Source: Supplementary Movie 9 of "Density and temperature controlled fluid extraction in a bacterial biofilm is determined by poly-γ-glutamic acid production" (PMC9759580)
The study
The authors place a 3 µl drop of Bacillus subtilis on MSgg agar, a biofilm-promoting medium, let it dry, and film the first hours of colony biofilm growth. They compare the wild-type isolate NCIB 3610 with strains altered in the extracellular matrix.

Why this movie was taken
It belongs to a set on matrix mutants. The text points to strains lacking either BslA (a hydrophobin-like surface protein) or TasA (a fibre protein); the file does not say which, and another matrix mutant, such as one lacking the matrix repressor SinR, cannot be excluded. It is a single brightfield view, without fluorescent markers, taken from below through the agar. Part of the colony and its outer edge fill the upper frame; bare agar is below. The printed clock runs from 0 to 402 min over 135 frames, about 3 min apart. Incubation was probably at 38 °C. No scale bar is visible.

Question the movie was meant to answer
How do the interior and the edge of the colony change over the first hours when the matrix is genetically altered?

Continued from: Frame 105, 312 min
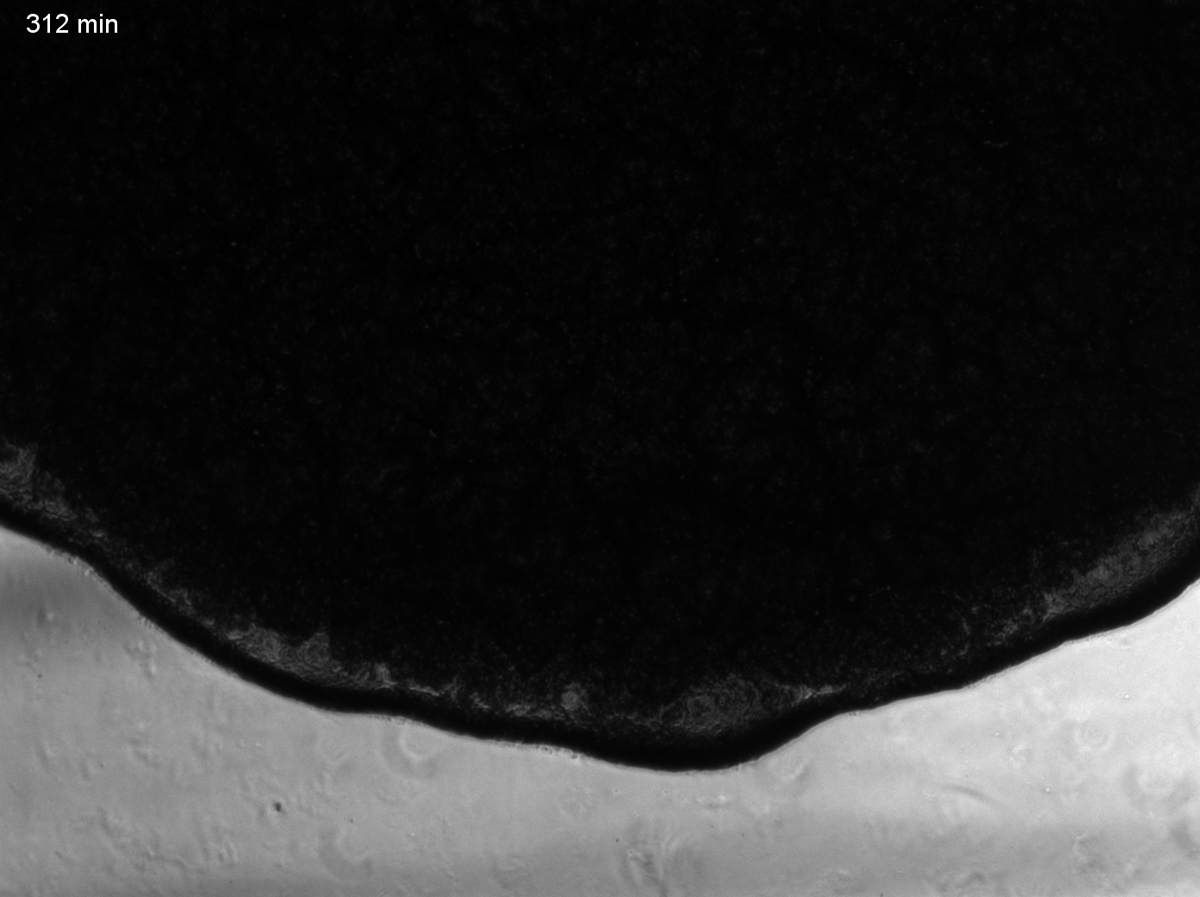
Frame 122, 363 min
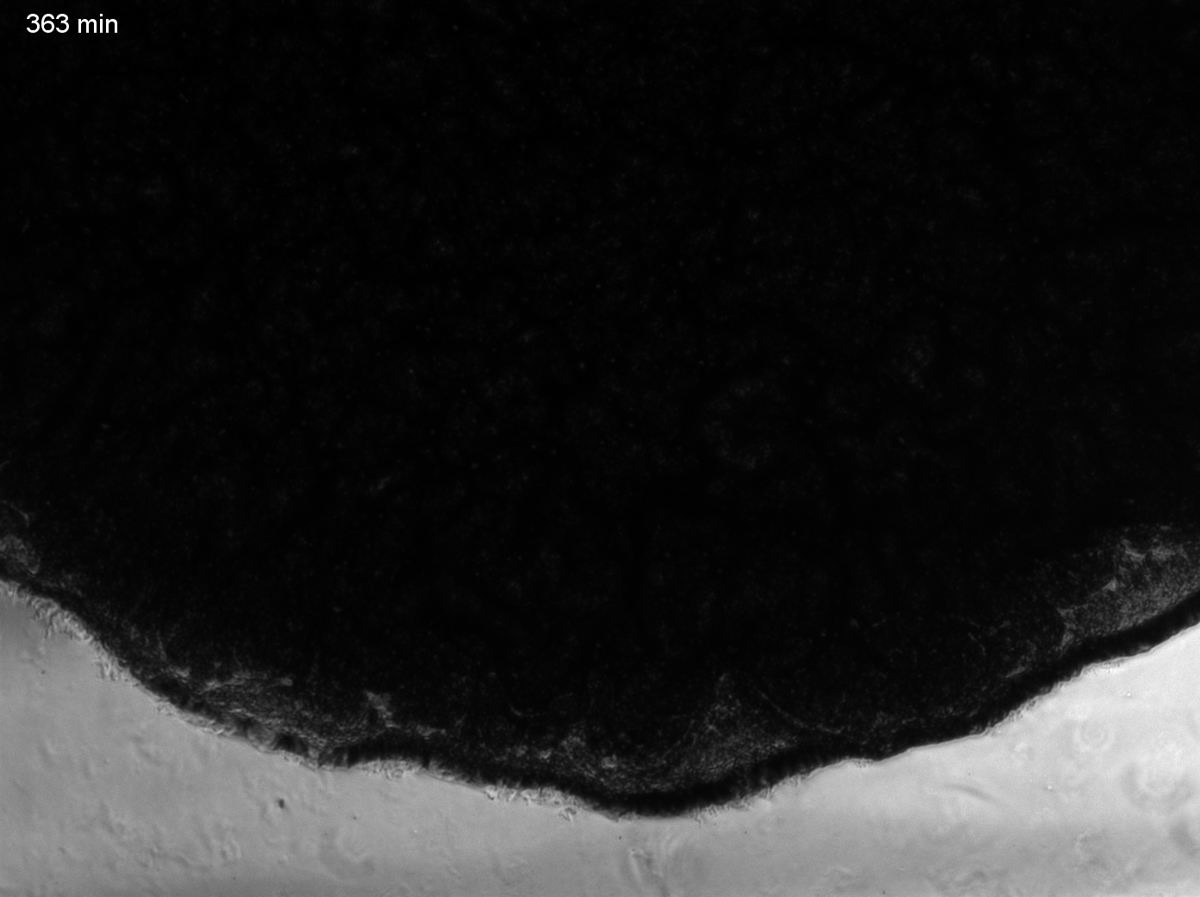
The colony's slower sectors speed up while its smooth margin breaks into a fringe of chains. Against fixed marks on the agar, the stretch beside the bulge more than doubles its pace from about 315–320 min and now keeps up with the bulge, which holds its earlier speed. The flank on the bulge's other side accelerates most, while the far flank slows slightly. The outline therefore becomes less scalloped, and local pinning has probably eased.

Over the same period bristle-like strands spread beyond the dark slope, from the accelerating flank and lobes to most of the edge, reaching the far flank last and most weakly. The slope becomes thinner and patchy where the fringe is strongest, so a thin layer of chains is probably creeping ahead of the thick front as the slope flattens there. Water loss, altered wetting or outward growth could each expose it; brightfield cannot separate these. In related work wild type and every matrix deletion tested sent chains out from the edge [PMC9486643], so the fringe does not identify the strain.

Behind the front, opaque masses enlarge with rounded borders, leaving translucent wedges. Deeper inside, the faint net of dark lines widens into winding bands, probably folds where biomass thickens under growth pressure, though pressing into the agar could look similar.

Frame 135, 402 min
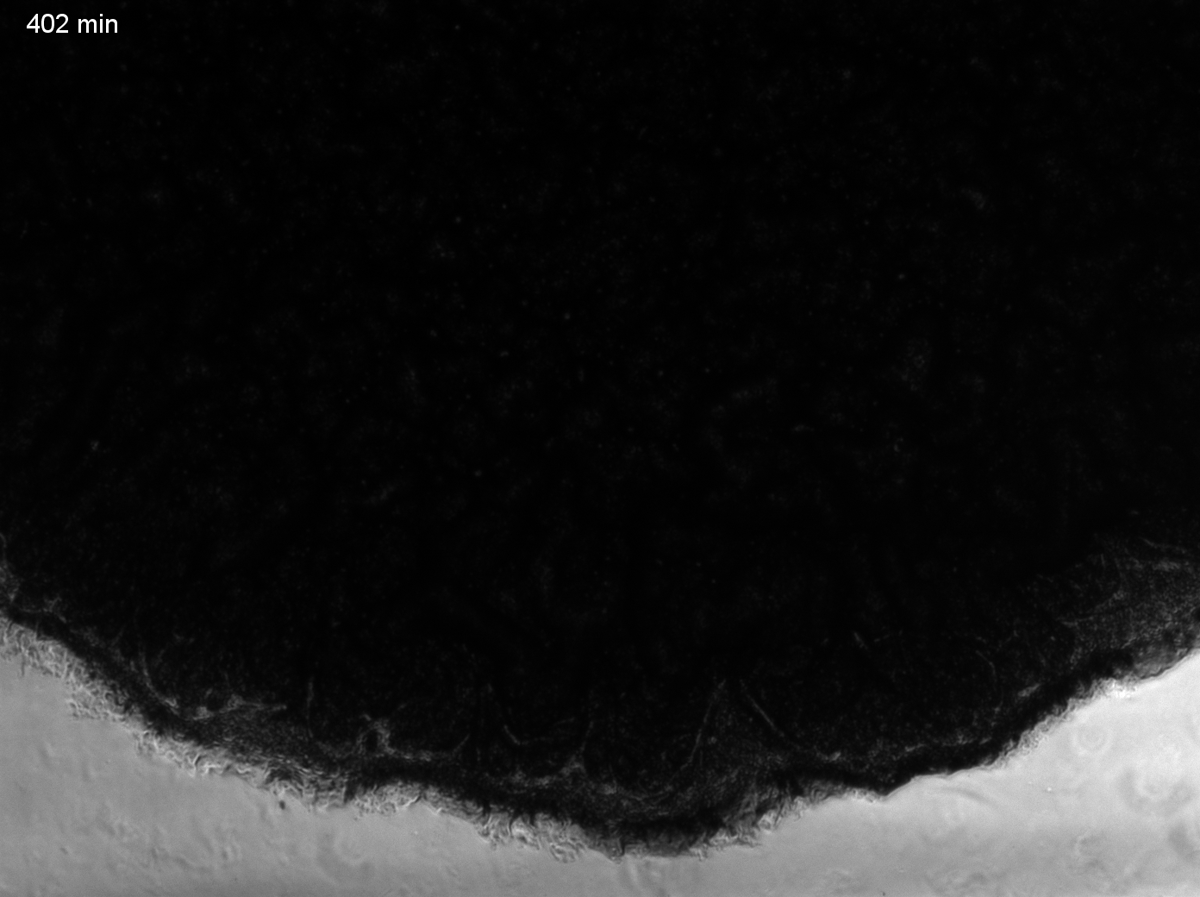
The colony now spreads mainly as a low layer of chains creeping ahead of its thick margin. The fringe widens from bristles into a mat of looped, interwoven strands, broadest on the flank where it first appeared. It takes over the bulge by about 384 min and becomes clear on the far flank by about 390 min, while the dark slope there breaks into patches. Lengthening chains, still joined end to end, probably buckle into loops as they push over agar. Early fluid loss or altered wetting could also expose them.

Against fixed agar marks, the bulge and its once-lagging neighbour now advance by similar distances. The first-fringed flank gains somewhat more and the far flank, where the fringe came last, clearly less, so spreading now follows the fringe more than the original pinning. Behind the front, translucent wedges shrink into narrow, curved seams between rounded opaque masses, probably where thickening chain domains press together. In the dark interior the winding bands widen further in the same places, as early wrinkles would, but brightfield from below cannot show whether they rise from the surface or dent the agar. Overall, growth filled and thickened the interior hours before the edge expanded. Without an identified wild-type comparison or matrix marker, this movie cannot assign that sequence to a particular mutation.

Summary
A *B. subtilis* colony grows as dividing cells, often left joined in chains, press against neighbours, agar and a wetted edge; matrix, water and surfactant can alter how easily they spread. Here the cells start in fixed clumps inside a dried drop boundary (0 min). They thicken in place by 57 min, and by 108 min the clumps become nearly opaque, probably by stacking into layers. Gaps close from their margins, with only remnants left at 210 min and the last gone by about 252 min. The edge roughens into loops and teeth, then becomes a smooth, steep margin between about 180 and 228 min, having barely moved until 210 min. A real front advances by 261 min, unevenly, giving the scalloped outline at 312 min. From about 310 min a low fringe of chains begins to appear beyond the thick margin, slower sectors speed up, and by 402 min the fringe leads most of the edge. Meanwhile a faint net of dark lines inside widens into winding bands, probably early folds. Growth therefore filled and thickened the colony before expanding it, probably because the original contact line resisted spreading.

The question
The movie answers the question partly. It clearly shows how interior and edge change in this colony: clumps thicken and merge in place (0, 57 and 210 min), whereas the edge stays nearly pinned, forms a steep margin (210 min), advances in lobes (312 min) and then puts out a chain fringe (402 min). It does not show what altering the matrix does. The strain is unnamed, and brightfield cannot detect BslA, TasA or exopolysaccharide. Three other colonies filmed in this study, strains also unstated, form a similar steep band at about 200 min, and two later put out a chain fringe, so the edge sequence is not special to this colony. Its clumped start and early opacity are: it passes under a fifth of the agar's light by about 160 min, the others not before about 340 min. Part of that gap may reflect the uneven inoculum. Clumping and chaining fit a *sinR* mutant, but are not diagnostic. Opacity makes later interior change faint, though not invisible.

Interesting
1. The edge unpins locally: a whorl of chains forms at about 231 min, one sector bulges outside it after about 243 min, and its lagging neighbour matches the bulge's speed only after about 320 min. Local wetting, friction or chain buckling may set the onset of spreading. The unevenness is certain, the cause is not. Prewetted agar, added surfactin and a surfactin-deficient strain would test it, with edge speed tracked by sector.

2. The margin turns from ragged to smooth and steep, then ragged again from about 310 min. Fluid may first swell over the chains and later recede or flatten, exposing them. The sequence is clear; a fluid cause is moderately likely. Side-view optical coherence tomography, humidity changes and agar osmolarity changes could separate fluid from cell stacking.

3. The interior net of dark lines seen from about 261 min widens in place into winding bands by 402 min, and curved seams separate opaque masses nearer the edge. The bands may be early wrinkles, which in other work need exopolysaccharide and TasA [PMC4403855]; the seams may be borders between chain domains. The pattern is real, its meaning uncertain. Surface profiling, longer filming, and *tasA*, *eps* and *sinR* strains side by side would test the wrinkles; mixing two differently labelled but otherwise identical strains would test the seams.

